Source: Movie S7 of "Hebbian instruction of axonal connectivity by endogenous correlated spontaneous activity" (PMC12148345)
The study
The authors image spontaneous activity of retinal ganglion cell axons in the superior colliculus (SC) of living neonatal mice, before visual experience begins, and track the shape and branches of single axons. They ask how activity patterns relate to axon shape.

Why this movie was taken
It shows the population activity over a wide area in a wild-type mouse at postnatal day 9; a companion movie shows an FRMD7 mutant. Retinal ganglion cells express the calcium sensor GCaMP6s, delivered by virus injected into the eye at P0 to P1, so the signal in the SC comes from their axons. Imaging is wide-field single-photon, in unanaesthetised, head-fixed pups in the dark. Single panel; colour shows fractional fluorescence change (ΔF/F) from 0 (blue) to 2 (red). R is rostral (up), C caudal (down). Orange dashed lines are drawn on; the caption does not define them. Recorded at 10 Hz, played at 20x; no clock or scale bar.

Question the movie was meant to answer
Where does spontaneous activity appear in the SC, what shape does it take, how does it change over time, and is it alike in different regions?

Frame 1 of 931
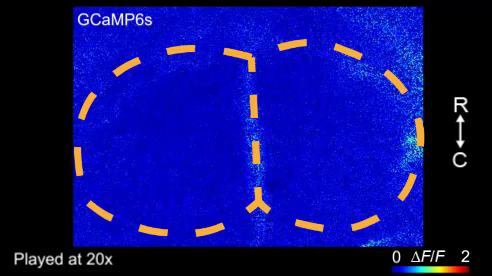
The retinal ganglion cell axons in both colliculi are almost silent, caught between bouts of activity. These axons cross mainly from the opposite eye and end in a map: temporal retina projects rostrally, nasal retina caudally, ventral retina medially and dorsal retina laterally. The dashed outlines probably mark the two colliculi and the midline between them.

At P9 the eyes are still closed, and in other work activity at this age comes from retinal waves, in which neighbouring ganglion cells fire bursts in sequence. Cholinergic starburst amacrine cells drive the earlier waves, and bipolar cell glutamate takes over at about this age. Because the map preserves neighbour relations, a wave crossing the retina should appear as a front crossing the SC, as spikes open calcium channels in the axons and GCaMP6s brightens. The sensor decays slowly, so a trailing edge will outlast the firing. The recording tests where such events start, how they travel and whether regions differ. FRMD7, lost in the companion mutant, acts in starburst cells to set up horizontal direction selectivity.

Now ΔF/F sits near zero across both colliculi. A weak, grainy rise at the lateral edge of the right colliculus could be a small or fading event, or noise where baseline fluorescence is low.

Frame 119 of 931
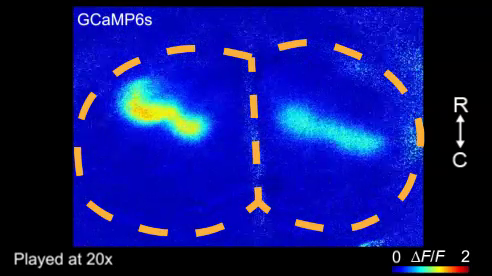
Ganglion cell axons in both colliculi have left the silent state, and activity now sweeps caudally through each map. After a long quiet stretch, axons at the rostral border brighten on both sides at almost the same time. On the left, a compact spot starts at the rostromedial corner, runs laterally along the border, then broadens into a mediolateral band and turns caudally. On the right, axons near the middle of the border brighten first, spread into a long oblique band and move caudally while dimming. Rostral axons return near baseline as axons farther back light up, so the calcium signal follows a travelling front, as expected of a retinal wave.

By the map, both waves now head from temporal toward nasal retina, the left one after first running from ventral toward dorsal. Other work found a temporal-to-nasal bias before eye opening and likened it to forward optic flow [PMC8805704, PMC12633556]; one pair of waves cannot establish it here. The shared onset could be chance or coupling between the eyes. A separate weak patch inside the left colliculus, ahead of the front, faded almost in place. The midline and vessels brightened just before the first axons fired and stayed bright through onset, probably from brain movement, which blurs the exact onset times.

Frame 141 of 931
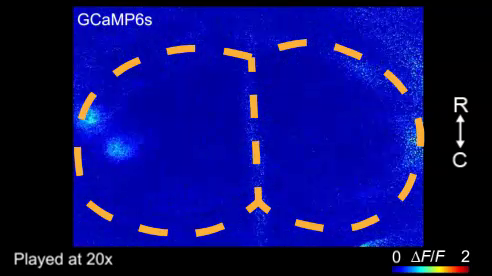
Both retinal waves are now dying out, and neither carries activity across the whole map: axons in the caudal part of each colliculus stay near baseline. The weaker right wave ends first. Its medial part dims with little further advance, while a faint lateral part continues caudolaterally before fading. In the left colliculus the active band slides laterally and caudally, loses its medial end, then splits into two dim patches, one at the lateral border and one just caudomedial to it. By the map, the left wave therefore keeps a component toward dorsal as well as nasal retina.

The shrinking, splitting front suggests that fewer neighbouring ganglion cells are being recruited, probably because retinal excitation is weakening, inhibition limits it, or cells ahead are refractory. At the lateral border, the wave could instead be leaving the imaged surface. Similar timing but different strength and extent suggests that each retina shapes its own wave, although uneven labelling could affect amplitude.

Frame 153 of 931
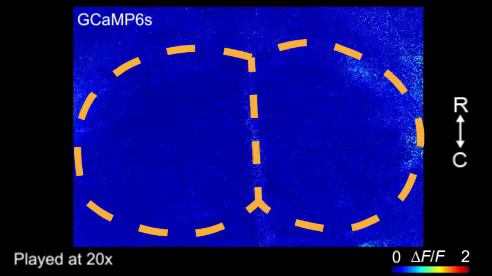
The left retina's wave has now ended, returning both colliculi to silence, and its two remnants finish differently. Axons in the caudomedial patch dim in place and recruit no neighbours, as expected if their ganglion cells have stopped firing and GCaMP6s is simply unbinding calcium. The lateral patch keeps moving: axons at and just beyond the outlined border brighten as those on its medial side fade, and the patch stretches caudally along the edge before disappearing. A fading sensor alone would not shift this way, so the wave was probably still recruiting ganglion cells, toward dorsal retina by the map.

This strengthens the idea that part of the wave left the visible surface, so its true end may be unseen. The other part stopped inside the map, where border loss cannot explain it. The grainy signal along the right lateral edge outlasts both waves, making uneven baseline or noise likelier than a brief event there.

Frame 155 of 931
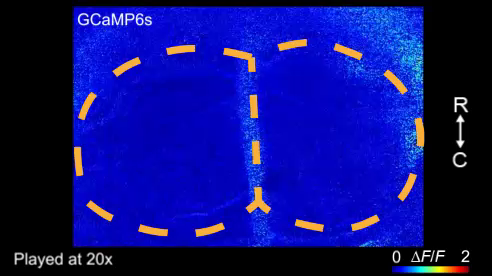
Retinal ganglion cell axons stay silent in both colliculi; what changes is probably the tissue around them, not their firing. Signal rises along the whole midline at once, continues beyond the outlines, and appears with a diffuse grainy rise outside the rostral and lateral borders. No front forms or enters either map, whereas a retinal wave should recruit neighbouring axons in sequence.

The midline strip probably overlies the large venous sinus, where labelled axons are sparse and baseline fluorescence is low, so a small change in light gives a large ΔF/F. The likeliest cause is a movement by the awake pup, which fits the thin curved lines in the caudal left colliculus, probably displaced vessel edges. A change in blood volume, and so in light absorption, could contribute. The similar midline brightening at wave onset therefore need not belong to a wave. The right lateral edge brightens too, further favouring low baseline there over axon activity.

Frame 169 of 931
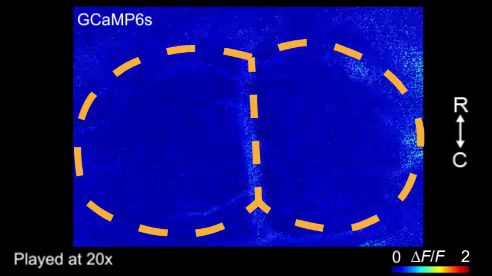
Retinal ganglion cell axons remain silent across most of both colliculi, with no travelling front since the paired waves ended. In other work, ganglion cells and the amacrine cells that drive them become less excitable after a wave, so this pause probably includes recovery in the retina, though the movie cannot separate that from a simple lack of new initiation.

The midline signal fades quickly and stays low; only a faint rise along its left flank now accompanies the return of the thin curved line in the caudal left colliculus. That pairing fits a small pup movement shifting vessel edges better than a slow change in blood volume.

One place is less clear: just inside the rostrolateral border of the right colliculus, a small grainy patch persists and is slightly stronger now, although the tissue outside is dimmer than before. It could be a few axons starting to fire, from temporal-dorsal retina by the map, but low baseline or the same movement could produce it. Only spread to neighbouring axons would identify a wave.

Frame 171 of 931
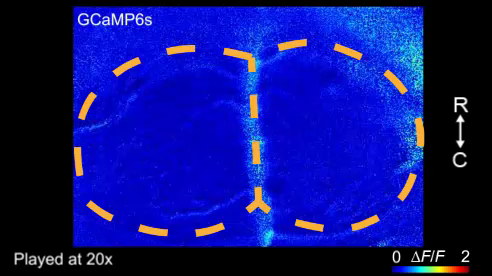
Ganglion cell axons still carry no clear wave; a stronger movement of the awake pup is probably shifting the brain under the microscope. The midline brightens along its whole length within two frames, and thin curved lines now appear together in both colliculi: at the left lateral edge, beside the rostral midline on both sides, and along the caudal borders. Some have a dark edge alongside, as expected when vessels shift relative to the baseline image. Neonatal pups twitch often in sleep, but this movie cannot show what kind of movement this is.

The rostrolateral patch in the right colliculus grows more diffuse and merges with a rise outside the border, without sending a front inward. That weakens the case for axons firing there, though movement could hide a weak onset. A faint spot just caudomedial to it is new, but a darker area lies beside it, so displaced tissue is as plausible as a few axons starting to fire.

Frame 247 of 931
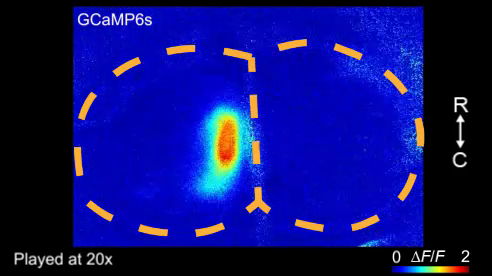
A new retinal wave is crossing the left colliculus. A small cluster of axons fires first, well inside the map, so the wave probably began in central retina rather than at an edge. Neighbouring axons join as activity moves caudally, then turns medially and slightly rostrally and broadens into a bright rostrocaudal band near the midline, while axons at the starting site return to baseline. By the map, the front heads first toward nasal and then mainly toward ventral retina. The first pair swept caudally and laterally, so direction is not fixed.

As the left cluster starts, a very faint patch on the right rostral border drifts laterally and fades without entering the map. It could be a weak start in temporal retina or low-baseline noise; either way, a wave in one eye need not produce one in the other.

Before this, a compact patch lit up at the rostromedial corner of the right colliculus and vanished without crossing the map. Its local shape and spread into the colliculus suggest a brief event in temporal-ventral retina, though movement and low midline baseline may have inflated it. The vessel lines disappeared before the left wave began, so movement does not explain that wave.

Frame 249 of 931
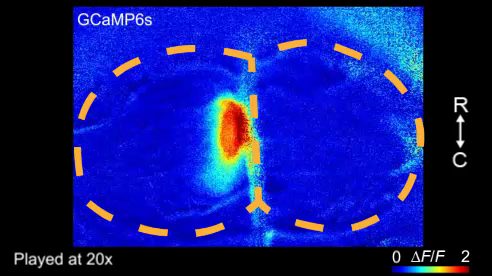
The left retinal wave has reached the medial border of its colliculus, recruiting axons beside the midline and slightly farther rostrally while the caudolateral tail stays weak. By the map, activity now reaches far ventral retina and leans toward its temporal side, continuing the turn already under way. A curved path suggests that the wave follows whichever neighbouring ganglion cells are excitable, rather than holding one fixed direction.

The pup probably moves at the same moment: the midline and the tissue outside the right rostral border brighten together, and vessel lines return in both colliculi. The thin lines suggest a tissue shift too small to account for the whole advance. Movement could still inflate ΔF/F along the medial edge, where the signal is strongest and grainy, so that peak need not mean stronger firing. Right collicular axons show no front, so the wave remains confined to one side.

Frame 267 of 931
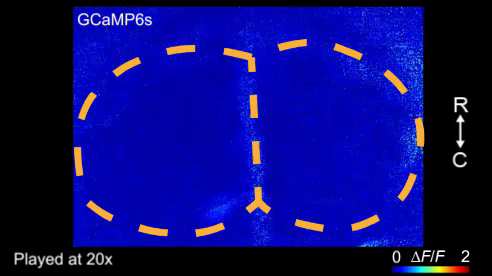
The left retinal wave has burned out against the medial border of its colliculus. Axons on its lateral side and caudal tail fall silent first, then those at the rostral end, leaving a shrinking spot beside the midline that dims almost in place. The rostral turn noted earlier therefore did not continue. By the map the wave ended in ventral retina, probably because it ran out of excitable ganglion cells at the retinal edge, though axons hidden beside the midline sinus could conceal a last stretch. The final dimming in place partly reflects GCaMP6s releasing calcium. Midline and vessel signals surge again as the wave fades, so the movement did not sustain it.

After that, a small patch of axons brightens near the caudomedial border of the left colliculus, separated from the finished wave by silent tissue. It stretches slightly toward the midline and weakens without forming a front. With the vessel lines gone, a brief, failed initiation in ventral-nasal retina is likelier than movement. The right colliculus shows no wave throughout.

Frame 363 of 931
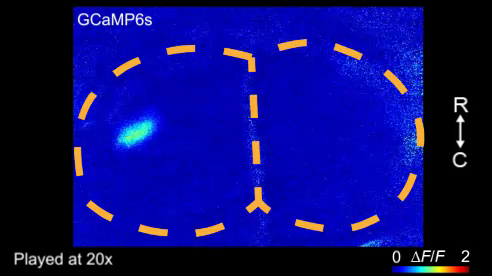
A third retinal wave is now travelling through the left colliculus. Axons fire first near the rostromedial corner, and the activity then divides into two moving patches. One runs caudally into the map and then caudolaterally, crossing about a third of the rostrocaudal length before it fades. The other appears on the rostral border just lateral to the start, follows the border laterally, brightens strongly, then turns caudally and is now a small oblique band in the lateral colliculus, with silent axons behind it.

By the map, one arm runs from temporal-ventral toward central retina and dies there, while the other runs along temporal retina from ventral to dorsal before turning nasally. The front probably split, although a second initiation beside the first is possible. The shorter arm may have met inhibition, refractory cells or too few excitable neighbours. The turn adds to the evidence that a wave's path is not fixed.

The haze beyond the rostral border moves with the wave, so it is probably scattered light or active incoming axons, unlike the brief vessel-line movement beforehand. Before this wave, the caudomedial patch faded and a second short-lived patch lit just lateral to it, without a front crossing the map. That suggests repeated weak starts or very limited spread in neighbouring nasal retina. The right colliculus shows no wave.

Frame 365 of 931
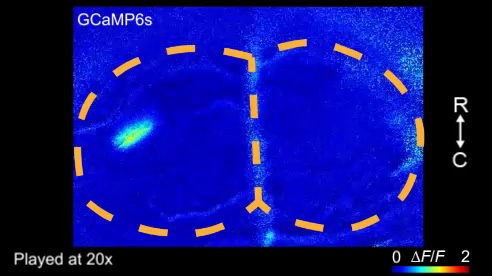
The third retinal wave keeps a compact group of axons active in the lateral left colliculus while the pup probably moves again. The oblique band brightens slightly and shifts a little laterally and caudally, continuing its earlier heading, toward dorsal retina by the map. So small a step could be newly recruited neighbouring axons, tissue displacement or both, so it should not be used to judge the wave's speed or strength.

Movement is the likelier source of the other changes. The midline brightens along its whole length, curved vessel lines reappear in the left colliculus and near the right rostromedial corner, and a diffuse rise spreads beyond the rostral borders. That rise is now far from the active axons, so haze there is not by itself evidence of incoming axon activity.

Right collicular axons still form no front. Movement occurs both with waves and in silence, so these coincidences do not show that one drives the other.

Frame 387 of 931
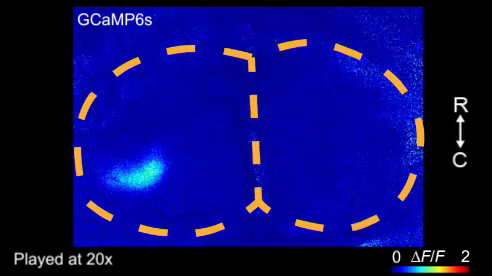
The third wave is still recruiting ganglion cell axons in the left colliculus, and its front is broadening and weakening as it moves caudally. The compact oblique band opens into a crescent that bulges caudally. Its lateral arm stretches toward the lateral border, while its medial arm trails and axons behind return to baseline. By the map, the wave keeps to dorsal retina as it runs toward nasal.

The bulge suggests that cells in the middle of the front are recruited ahead of those at its ends. Peak signal falls even as the front widens, probably because fewer cells fire together or each fires less, though uneven labelling could contribute.

The vessel lines vanish early while the front keeps advancing, so the shift is true propagation. The midline glow outlasts those lines and fades slowly, so displacement alone may not explain it; blood volume could contribute. The right colliculus shows no wave.

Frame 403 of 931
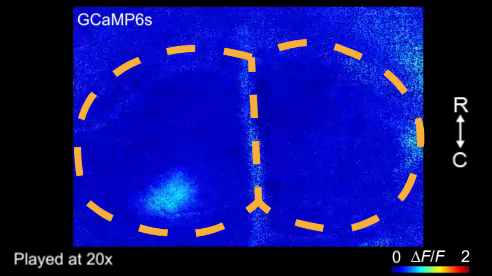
The third wave nearly goes silent, then activity reappears just ahead of where it stalled. Ganglion cell axons along the left collicular crescent brighten slightly, then lose signal together with little advance, so their ganglion cells probably stopped firing almost in unison. A compact group then lights up just caudomedial to the crescent's fading medial end and spreads to neighbours, chiefly caudally and somewhat medially, while the lateral arm stays silent. By the map, nasal retina is now active, closer to its dorsoventral middle.

The closeness suggests that residual excitation re-ignited cells ahead of the spent front, although a separate initiation is possible. The crescent's leading bulge did not predict this path, since activity resumed beside its trailing medial arm.

Brightening at the midline and right lateral edge comes with no front in the right colliculus, again favouring movement or low baseline there.

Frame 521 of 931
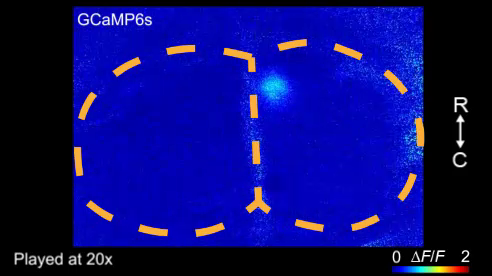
The right retina carries its first full wave since the opening pair, and it runs against the earlier caudal sweeps. The restarted left patch first dies without becoming a broad front. After probable pup movements, axons fire at the left lateral border, and activity passes caudally along it to the caudolateral corner, then curves medially inside the caudal border and fades. By the map, this is probably one wave moving through dorsal retina and turning in nasal retina.

As that left patch fades, right axons start firing at a nearly mirrored place in the caudal half of the map. They spread rostrally and medially as an oblique band that reaches the midline, then shrink to a compact group that keeps moving rostrally and is now near the rostromedial corner. Neighbouring axons light up in sequence without a gap, so this is one wave, crossing by the map from nasal through ventral toward temporal retina. The temporal-to-nasal direction is therefore not a rule here.

The mirrored start could reflect coupling between the eyes, but one case could easily be chance. The right retina's long stretch without a wave was not an inability to fire, and an earlier brief event near this corner shows that these axons can fire repeatedly.

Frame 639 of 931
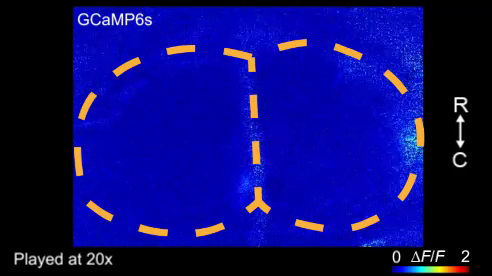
Both retinas fire again almost together, and both waves start in axons at the rostral border and head caudally, repeating the opening pair. The earlier right wave brightened at the rostromedial corner and ended there first, and the pup probably moved just before the new onset. On the left, two neighbouring groups merge into an oblique band that travels caudally with silence behind it. The right wave stays compact, drifts caudolaterally and dies at the lateral side.

A second group appears beside the left front's medial end and divides. One part joins the front and moves on caudally; the other runs rostrally beside the midline to the border and dies, so a wave can send an arm back toward temporal retina. The main front weakens laterally and fades in the caudomedial colliculus, crossing most of the map from temporal to ventral-nasal retina.

As it fades, a compact group beside the midline flares to a brighter peak than the passing front had there, then dims in place. The front crossed these or immediately neighbouring axons about 20 frames earlier, so recovery from firing can be quick in ventral retina.

A second matched pair supports the temporal-to-nasal bias and allows that onsets may sometimes be coupled, perhaps through shared brain state. Retina-to-retina axons exist, but direct evidence that they modulate waves is lacking [PMC5866508]. Two pairs could still be coincidence, and extent differs between the eyes.

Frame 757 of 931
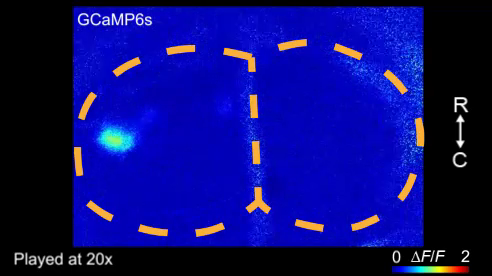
The two retinas take turns again, right then left, so their shared onset did not lock them together. On the right, axons fire from the lateral border inward. An oblique band forms there, shifts to mid-colliculus, opens into an arc, then fades as a dim patch near the caudomedial border. By the map, this wave crosses from dorsal through central to ventral-nasal retina. The pup probably moves early on, but a shift across half a colliculus is far too large for displacement. The bright spot at the right lateral edge in the previous frame was therefore probably this wave arriving, not noise.

As the right wave fades, a compact group of axons near the left rostral border flares strongly and dims almost in place, a brief event in temporal retina that recruits few neighbours. While it fades, a weaker patch enters at the rostrolateral border. This second patch becomes the wave: it moves medially into the map, turns caudally and strengthens, and has now swung back laterally in the lateral colliculus. By the map, it stays in temporal-dorsal to dorsal retina. The brightest start therefore fails to spread while the weaker one travels, so a strong local burst does not guarantee a wave. Faint spots behind and near the midline are too weak to call waves.

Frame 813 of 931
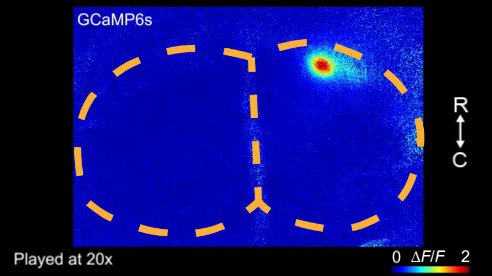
The left retina's wave runs out, and after a silent interval in both colliculi the right retina starts one of its own. On the left, the active patch first hugs the lateral border, then moves caudally and opens into a short oblique band whose medial end is brighter. It then dims almost in place, short of the caudal border. By the map, the wave passes through dorsal retina toward nasal. The third wave also ran caudally through lateral colliculus, so these cells can relay waves that arrive from different starting places. It stops inside the map, so probably too few excitable ganglion cells lay ahead.

On the right, a faint group of axons at the rostral border becomes a compact, very bright spot slightly farther caudomedially, with a weaker lateral tail. Its ganglion cells, in temporal retina, are probably bursting densely together, although local labelling also affects ΔF/F. The midline stays dim and no vessel lines appear, so movement is an unlikely cause. Another rostral onset fits the temporal starting bias, but its course is not yet clear.

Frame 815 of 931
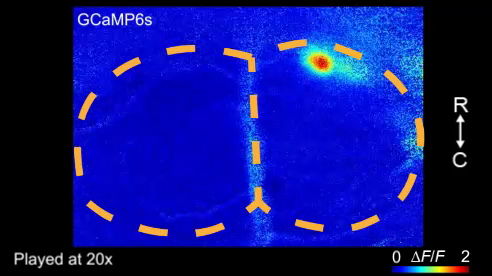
The right retina's wave keeps the same compact group of axons firing at the rostral border while the pup probably moves again. Peak signal in this group hardly changes. The small shift of the spot, rostral and slightly medial, is more likely displaced tissue than a new heading: it comes just as the midline brightens along its whole length and curved vessel lines reappear in the left colliculus. The spot was already bright before these signs, so movement did not create it.

Axons in the weaker lateral tail brighten a little, which could mean recruitment along temporal retina toward dorsal. However, haze also rises beyond the rostrolateral border, where baseline is probably low, so movement may account for much of this gain. No front has yet moved caudally into the map, leaving the wave's course undecided. The left colliculus stays silent, so this rostral onset, unlike those of the two matched pairs, has no partner so far.

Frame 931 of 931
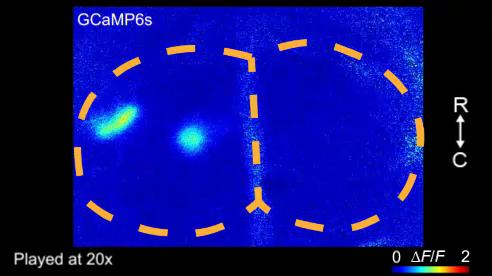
The right retina's wave takes a long curved course, and before it ends both retinas start new waves at the front of their maps. On the right, the bright rostral group divides into two patches that travel caudolaterally to the lateral border. Activity almost disappears there, then re-enters the map just farther back and moves caudomedially as a weak patch. By the map, this wave runs from temporal through dorsal retina and curves back toward nasal-central retina, so fading at the border was not its end. Meanwhile a small left patch near the caudomedial border flashes in place, at the same site as an earlier failed event, which marks ventral-nasal cells as a repeated starting point.

Left axons then light up along the rostral border, and a few frames later right axons fire beside the rostral midline. The right group becomes a bright strip that extends caudally along the midline, then shrinks to a patch in mid-colliculus and fades, crossing ventral retina. The left strip separates into two patches that travel caudally, one first hugging the lateral border and the other more medial, and both persist as the movie ends. Vessel lines appear only after both onsets, so movement did not create them.

Three caudal-going fronts support the temporal-to-nasal bias, but the right lateral patch moves mainly medially at the same time. Near-matched onsets again allow some coupling between eyes; different sites and durations show that each retina shapes its own course.

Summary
In other work, retinal waves at this age spread as amacrine and bipolar cells recruit neighbouring ganglion cells. The axonal map carries each wave into the colliculus, where GCaMP6s reports calcium entry. The movie has no clock; 931 frames would span about 10 minutes if the video runs at 30 frames per second.

Ganglion cell axons alternate between silence and local, moving activity. After initial silence, paired waves start rostrally and sweep caudally (frame 119), ending by 153. Silence follows, interrupted by probable pup movements (155–171). Left waves then run to the midline (247–267) and, after dividing rostromedially, along the rostral border into lateral colliculus (363–387), where activity restarts beside the stalled front (403). A right wave then crosses from caudal to rostral (about 485–530), opposite to most others. A second rostral pair sweeps caudally, and left medial axons fire again soon after the front passes (about 620–630). A right wave crosses medially and a left wave enters from the lateral border (by 757). The next right wave starts rostrally (813), curves through lateral colliculus and back into the map. New waves begin rostrally on both sides (about 879–887); two left patches remain active at 931. Fronts probably stop where ganglion cells are refractory, inhibited or too weakly excited.

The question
The movie answers this partly. Activity appears in both colliculi, usually as compact patches, oblique bands or crescents that move into neighbouring axons and leave silence behind (119, 363, 387, 931). Some patches flare and fade nearly in place (267, about 707, about 835). Waves come intermittently between silent periods (1, 169), and they change shape and direction, split, stall and restart.

Regions are not alike. Outside frames with probable movement, the rostral, middle and caudal thirds are active for about 4.0, 3.7 and 0.9% of the time on the left and 3.1, 2.0 and 0.3% on the right. Many waves start rostrally, but others begin centrally, laterally or caudally. Local front movement is caudal in 53% of left and 39% of right samples, against 4% and 18% rostral; the rest is mainly medial or lateral. This fits the temporal-to-nasal bias reported at this age [PMC8805704, PMC12633556] without being a rule. Samples within a wave are not independent. The two sides fire together or alone. One pup, few waves, uneven labelling and movement prevent firm regional statistics, and single-axon shape is not visible.

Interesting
1. Axons beside the left midline carry a passing front near 599, then the same or adjacent axons flare more strongly in place near 625. Firing does not always leave cells unresponsive for long. The second firing is clear; whether the same ganglion cells fire twice is not. Test: image single ganglion cells through successive waves and measure recovery while blocking inhibition or glutamate uptake.

2. Activity resumes next to a stalled front's trailing medial end (403). Residual glutamate or uneven recovery from refractoriness could re-ignite it. The restart itself is fairly clear; the cause is a guess. Test: image glutamate and calcium together in isolated retina, then block glutamate uptake or receptors and measure restarts.

3. Both sides begin rostral waves nearly together three times (before 119, near 549 and near 879–887), and once start at nearly mirrored caudal places as one wave follows another (near 485). Extent and course differ, and other waves are one-sided. Brain state could sometimes align onsets; movement surrounds the first two rostral pairs but follows the third. Retina-to-retina axons are another possibility, but direct evidence that they modulate waves is lacking [PMC5866508]. Low confidence. Test: compare onset coincidence with time-shifted data, track movement, and silence one retina or its projection to the other.

